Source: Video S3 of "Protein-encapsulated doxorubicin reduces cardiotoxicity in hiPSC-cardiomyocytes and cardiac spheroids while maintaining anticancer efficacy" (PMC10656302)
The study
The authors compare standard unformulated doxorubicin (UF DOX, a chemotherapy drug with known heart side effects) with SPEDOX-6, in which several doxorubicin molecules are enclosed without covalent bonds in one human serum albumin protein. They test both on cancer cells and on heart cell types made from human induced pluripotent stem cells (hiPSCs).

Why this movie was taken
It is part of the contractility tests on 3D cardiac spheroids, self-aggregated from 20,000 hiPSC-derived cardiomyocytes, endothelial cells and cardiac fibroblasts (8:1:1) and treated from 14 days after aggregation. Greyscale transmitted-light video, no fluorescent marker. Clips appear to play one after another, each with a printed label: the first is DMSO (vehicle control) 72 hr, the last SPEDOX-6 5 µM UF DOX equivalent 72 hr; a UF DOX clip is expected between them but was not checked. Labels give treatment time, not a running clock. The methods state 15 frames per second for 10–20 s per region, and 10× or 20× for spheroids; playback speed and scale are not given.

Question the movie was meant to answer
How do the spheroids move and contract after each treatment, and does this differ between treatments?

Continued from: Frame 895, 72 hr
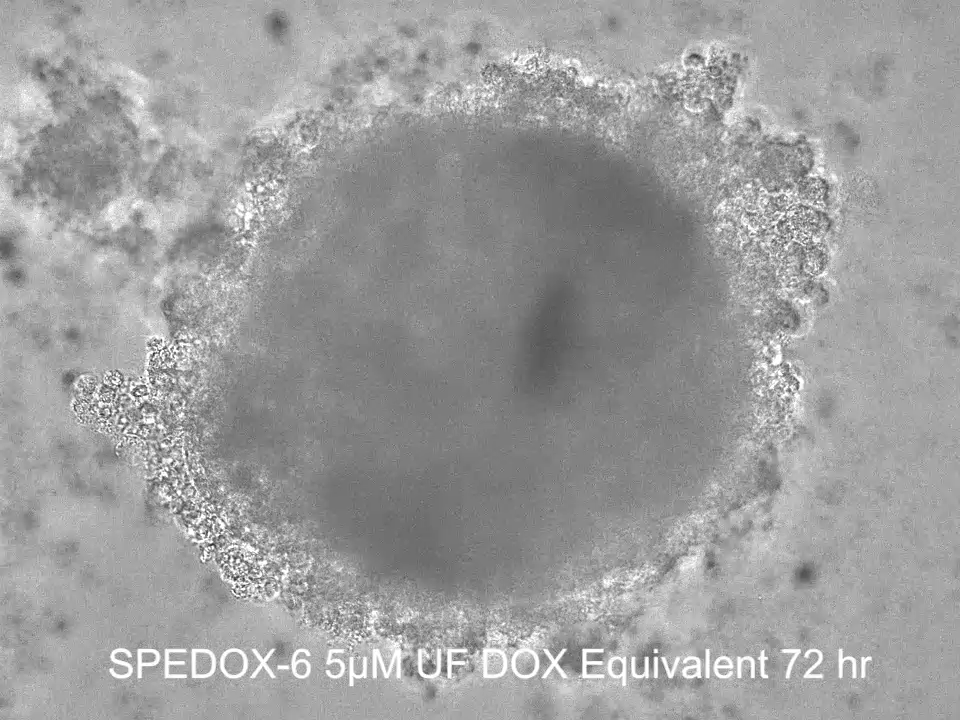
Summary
Cardiac spheroids beat when pacemaker-like cardiomyocytes fire, gap junctions spread excitation, and calcium-triggered sarcomere shortening pulls on a shared matrix. This movie shows only the movement; the electrical and calcium steps are inferred. All three clips were taken at 72 hr of treatment, so they compare separate spheroids rather than follow injury over time.

In the first clip, the vehicle-treated spheroid completed three beats and began a fourth, with onsets about 95, 87 and 80 movie frames apart. Each time the flank folded, the upper margin drew in and the lobes were pushed outward by about 2% of the spheroid's width; the tissue then re-lengthened and rested.

In the second clip, the spheroid given unformulated doxorubicin had a frayed rim of rounded cells and debris and never visibly beat. Three minute rim shifts, each under 0.1% of its width and alike in pattern, probably report weak residual contraction.

In the last clip, the SPEDOX-6-treated spheroid had a granular, clustered rim around a compact mass. It contracted and relaxed twice, about 213 frames apart, with displacements as large as the control's. Rim damage was therefore present but had not abolished pacemaking, force or relaxation.

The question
The movie answers partly. The treatments clearly differ in these examples: the vehicle-treated spheroid beat repeatedly, the unformulated-doxorubicin spheroid showed no visible beat, and the SPEDOX-6 spheroid made full-sized beats roughly two and a half times less often than the control, if the clips share a playback rate. The evidence is the vehicle flank alternating between smooth and folded, the nearly unchanging unformulated-doxorubicin rim, and the SPEDOX-6 projecting cluster moving out while the opposite flank draws in, then both reversing.

The paper's companion movie of similar spheroids with a calcium reporter in the cardiomyocytes agrees in outline. Vehicle and SPEDOX-6 spheroids each show two calcium signals accompanying movement, dimmer after SPEDOX-6, and the unformulated-doxorubicin spheroid shows none. There the SPEDOX-6 and vehicle intervals are nearly equal, so slower beating may be a trait of this one spheroid rather than a drug effect.

With one spheroid per treatment here, and no verified playback rate or scale, this movie cannot establish absolute beat rate, regularity, force or how general the differences are.

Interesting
1. Rim injury and beating came apart under SPEDOX-6. Outer cells may meet more drug, or the non-myocytes may be more vulnerable: its developers summarise robust uptake and killing in hiPSC-endothelial cells and fibroblasts, with cardiomyocytes and spheroids less affected (PMC11899045). The separation is clear in this spheroid; its cause is a guess. Sectioning with troponin T, CD31, vimentin and cleaved caspase-3 staining, plus doxorubicin autofluorescence, would map cell loss and penetration.

2. In the vehicle-treated spheroid the flank let go before the upper margin in all three completed beats, and it drew in first wherever the upstroke was resolved. This could reflect a nearby pacemaker with earlier repolarisation, faster calcium clearance, or lower regional stiffness. I am fairly sure of the order, much less of the cause. Voltage and calcium imaging with displacement tracking, then local stiffness measurement, would separate these.

3. The unformulated-doxorubicin spheroid was not perfectly still: the same tiny rim movement appeared three times, at unequal gaps. A small surviving, poorly coupled group of cardiomyocytes could produce it. I am fairly sure that the pattern repeats, only moderately that it is contraction, since the shifts are so small. Longer uncompressed recording, electrical pacing with calcium imaging, viability assays, and drug washout would test this and its reversibility.

